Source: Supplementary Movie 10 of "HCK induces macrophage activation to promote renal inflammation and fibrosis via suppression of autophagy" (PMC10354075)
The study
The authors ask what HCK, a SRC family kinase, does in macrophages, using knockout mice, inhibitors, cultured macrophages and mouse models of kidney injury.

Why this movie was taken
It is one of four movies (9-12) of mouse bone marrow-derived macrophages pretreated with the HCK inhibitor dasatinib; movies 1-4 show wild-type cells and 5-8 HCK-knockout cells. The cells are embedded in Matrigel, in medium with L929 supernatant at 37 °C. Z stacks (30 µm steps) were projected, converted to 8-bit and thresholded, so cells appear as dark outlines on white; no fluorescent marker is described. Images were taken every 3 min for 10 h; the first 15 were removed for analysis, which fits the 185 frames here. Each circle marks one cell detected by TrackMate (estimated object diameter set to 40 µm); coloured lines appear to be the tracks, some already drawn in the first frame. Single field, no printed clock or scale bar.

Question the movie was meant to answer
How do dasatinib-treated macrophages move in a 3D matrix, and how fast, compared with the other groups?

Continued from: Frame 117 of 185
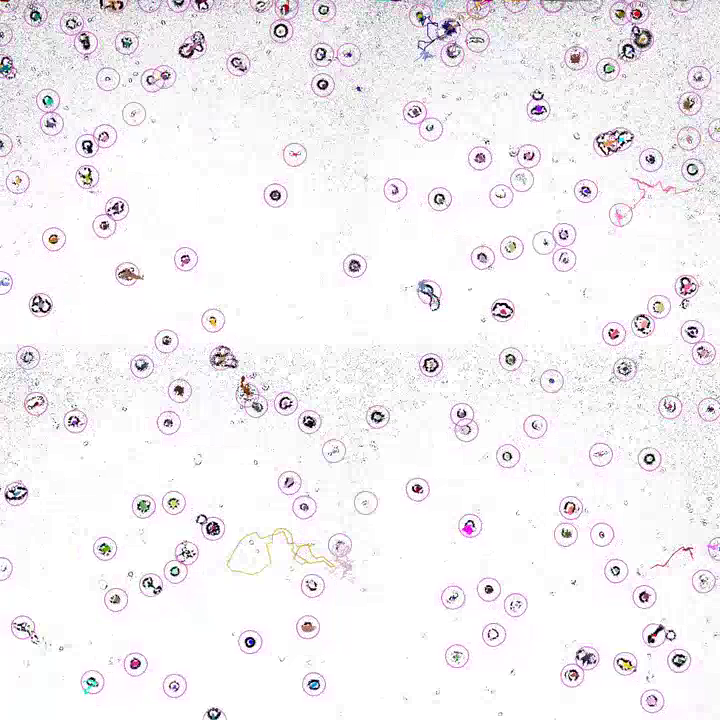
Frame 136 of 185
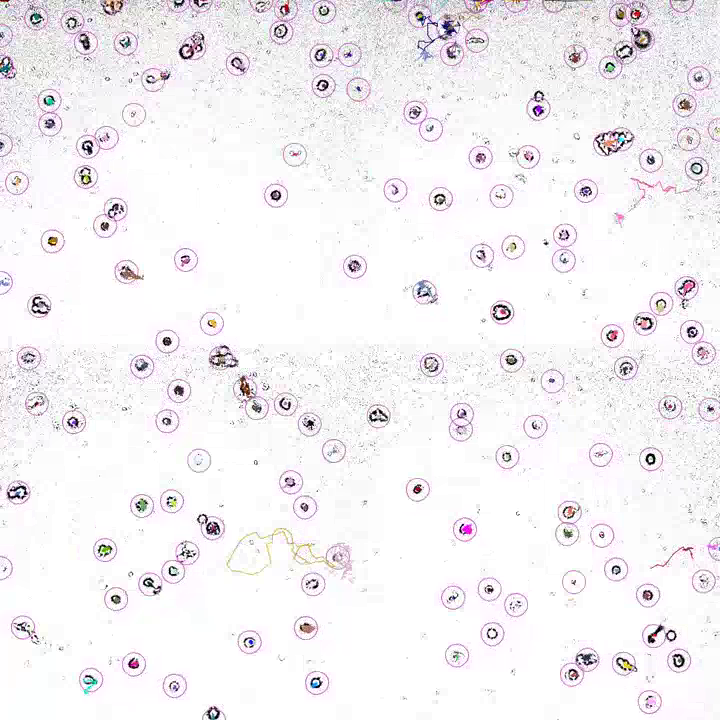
The clearest activity is one macrophage reaching over its neighbour and pulling back. Right of the field's centre, the bulk of the long, curved outline first slides onto the lower cell's site within about 9 min, some 15 µm if circles are 40 µm, leaving only a thin stretch behind. It then withdraws about 20 µm in 6 min and slowly rounds up near where the upper cell began. Both front extension and rear retraction therefore still work under dasatinib. A faint, broken outline is left at the lower cell's old site. That neighbour, round and almost motionless until now, may have been partly engulfed, burst, or pushed to another depth. A phagocytic attempt on an inert cell fits well, but outlines cannot prove it.

The resident right of the central cluster abruptly loses its changing ring within about 6 min and becomes a compact, spiky dark body that then hardly changes. Its cortex has probably stopped working, perhaps through death; a shift in focus is also possible.

The former wanderers do not restart, and the upper-right one is still intermittently detected at the same spot, a stop longer than its earlier pauses. Elsewhere, a rounded resident turns triangular almost in place.

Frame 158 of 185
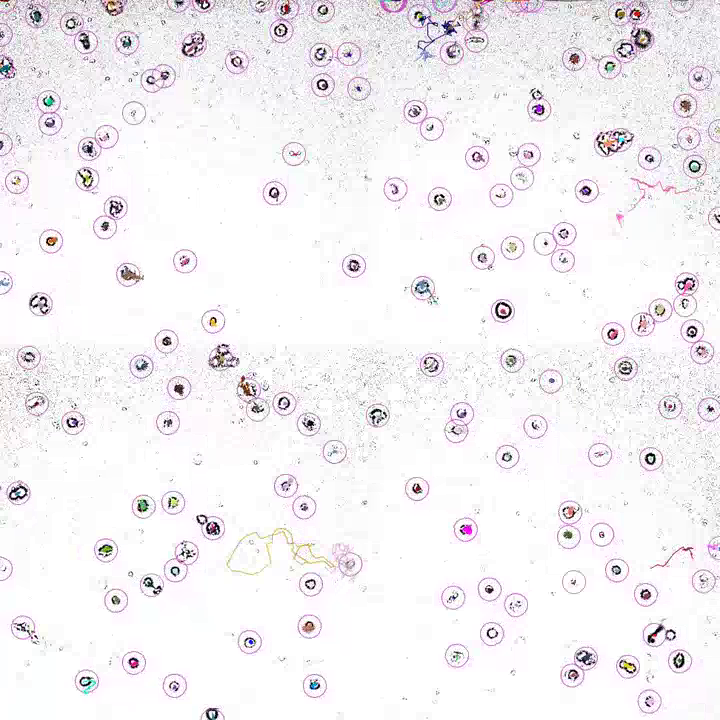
The upper-edge wanderer restarts while the others stay parked. After some two hours of reshaping almost in place, it travels about 50 µm along the upper margin over these 66 min, taking circles as 40 µm, nearly 1 µm/min, with frequent changes of shape. A long stop therefore does not mean that a cell has lost its ability to move. The macrophage beyond the loop ends only about 25 µm away, a net 0.4 µm/min, still beside its tangle. The upper-right wanderer is detected on and off at the same spot, so its arrest has now lasted more than three hours. Lost polarity or tight gel could hold it; declining health is also possible.

The residents' cortices mostly stay active: a triangular cell near the centre rounds into a ring, and one in the right-hand group goes from a bold ring to a faint, ragged outline within about 25 min, then stays so, perhaps flattening or shifting in depth. The spiky body right of the central cluster is an exception, with almost no change.

The contracted cell right of centre keeps its compact body, beside the faint outline at its neighbour's former site. An outline at the right margin could be a cell edging into view, but its travel is not shown.

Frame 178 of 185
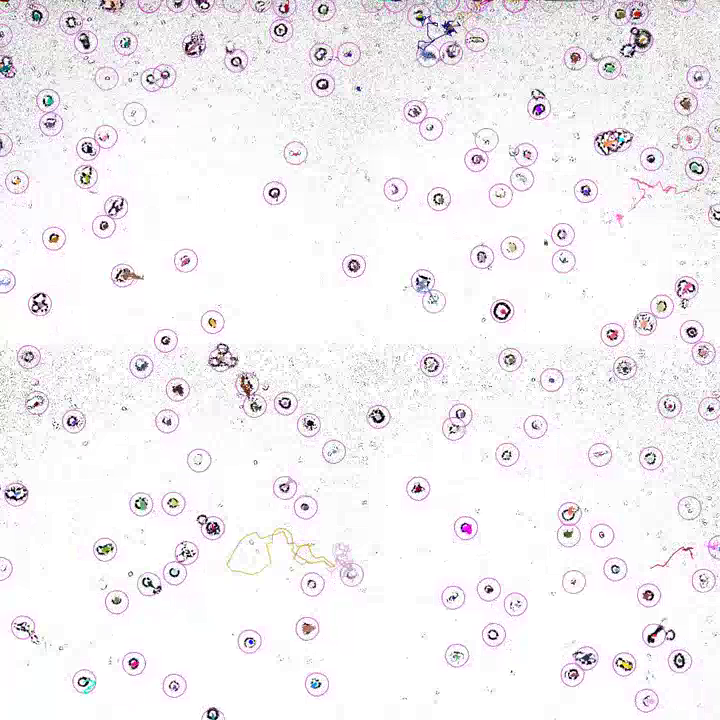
One macrophage makes a clear late run through a field of otherwise parked cells. Taking circles as 40 µm, the wanderer at the upper edge turns back from the margin and covers about 130 µm in 36 min, about 3.5 µm/min. It passes directly over or against a resident, merging with its outline for about 10 min, then comes out on the far side while the resident keeps its place. It then stays there, apparently joined to the resident by a thin strand, perhaps a tail held by old adhesions. Rear release thus looks slower than forward movement, though that link is a guess. The run also shows that motility has not simply worn off by nearly nine hours.

The cell beyond the loop ends less than 20 µm away, about 0.3 µm/min, and the upper-right wanderer does not advance, an arrest of more than four hours. Lost polarity, tight gel and poor health all remain possible for it.

The contracted cell right of the field's centre edges roughly 10-15 µm from the faint outline at its neighbour's site, which stays put and is detected separately. Nearby, a cell in the right-hand group alternates between ringlike and lobed forms almost in place, so its cortex still deforms.

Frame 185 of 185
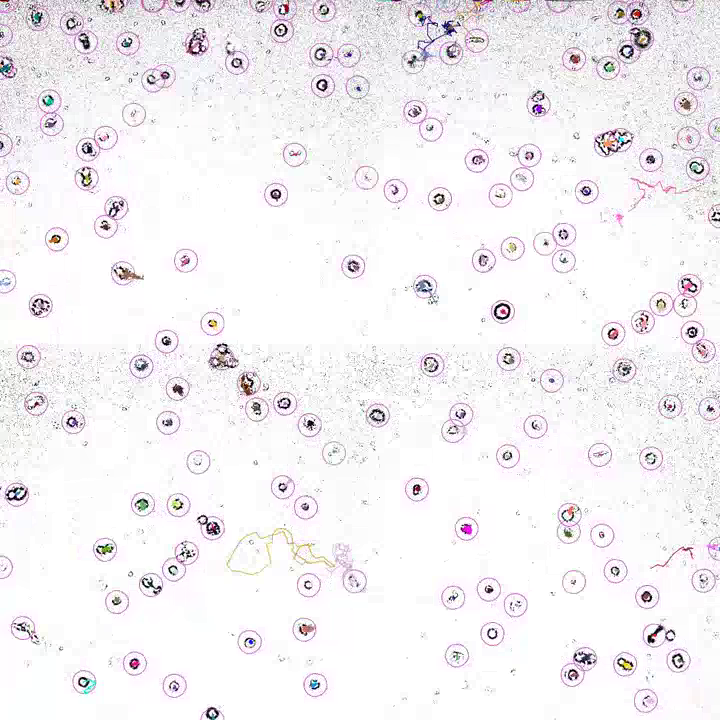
Most dasatinib-treated macrophages finish as they began, reshaping in place, but the upper-edge wanderer is moving again. In the last 9 min it covers about 30 µm away from the resident it had crossed, over 3 µm/min taking circles as 40 µm, and the strand that seemed to join them is no longer seen, as expected if its rear has let go. The cell beyond the loop shifts only about 10-15 µm, and the upper-right one is detected just once, roughly 20 µm from its old stopping point. The contracted cell right of the field's centre edges about 10 µm back toward the faint outline beside it. In the right-hand group, a ragged ring narrows and lengthens almost in place.

Over the whole movie, these cells can contract and retract, and a few cross the gel in bursts of several micrometres per minute. Most lack sustained travel, but so do most cells in the untreated and knockout movies checked, so confinement by this gel is a better general explanation than a drug-specific loss of polarity or grip. An average speed blends many jiggling cells with rare runners, so any drug effect must be sought in many fields and in the runners.

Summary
Macrophages in this gel need front extension, grip or squeezing, and rear contraction to act together; under dasatinib, most cells show the shape changes without the travel. Throughout 9.2 h, most residents bulged, lengthened and rounded up, yet remained within about half a cell width of where they started. Their cortex, presumably actomyosin-driven, therefore stays active. Most cells in the untreated movies stay put too, so the gel itself probably confines them.

A small minority wandered, at different times. Taking circles as 40 µm, a small, faint cell ran its looping path in bursts of 2-8 µm/min from about 0.4 to 3.8 h, reversing and pausing. A slower cell near the upper right margin advanced at about 1-3 µm/min between roughly 2 and 4.5 h, then stopped. One near the lower right margin moved from about 4.4 to 5.8 h, reaching 4 µm/min. Another entered at the upper edge at about 2.4 h, rested for some two hours, ran about 130 µm between 7.9 and 8.5 h, and was moving again at the end. Near 5.8 h, one macrophage reached over a still neighbour and withdrew.

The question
The movie answers this partly. Most treated macrophages deform in place: of about 120 cells followed throughout, nearly all end within 20 µm of their start, with a median net shift of only 2-3 µm. Over 30-min steps they move at about 0.05 µm/min. The 3-min speed of about 0.6 µm/min is mostly jiggle and detection noise. Rare cells travel at several µm/min (frames 8-76 loop cell, 42-90 upper-right, 89-116 lower-right, 158-170 and 182-185 upper-edge). In two untreated movies the median net shifts were about 2 and 4.5 µm, in two knockout movies 3 and 4 µm, and in the other dasatinib movie checked about 3 µm. Fields within a group differ as much as the groups do, so these six movies do not show a clear slowing of resident cells. This comparison leaves out short-lived tracks and depends on the 40 µm scale; it does not test the authors' full track analysis.

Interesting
Motility is intermittent rather than lost with time: the upper-edge wanderer restarted after two hours and ran late, whereas the upper-right one never resumed a run. I am fairly sure of this timing but not its cause. Polarity that comes and goes, or local soft gel, could explain it. Actin reporters, labelled Matrigel and time-matched vehicle controls would test it. Other work reports that HCK loss reduces mesenchymal but not amoeboid macrophage migration (PMC4594015), so small, round runners could escape the inhibitor, or be another leukocyte; a macrophage marker would tell.

The resident right of the central cluster changed shape for almost six hours, then within about 6 min (frames 118-120) became a compact, spiky body that stayed nearly unchanged to frame 185. Death is plausible, a focus shift possible. A viability dye would decide.

Two neighbours right of the field's centre met in frame 117. The upper one covered the lower's site by frame 120, then drew back, leaving a faint, broken outline there to frame 185. The sequence is clear; partial engulfment, rupture or displacement in depth are guesses. Mixing cells with two membrane labels, plus a nuclear marker and finer z steps, would distinguish them.

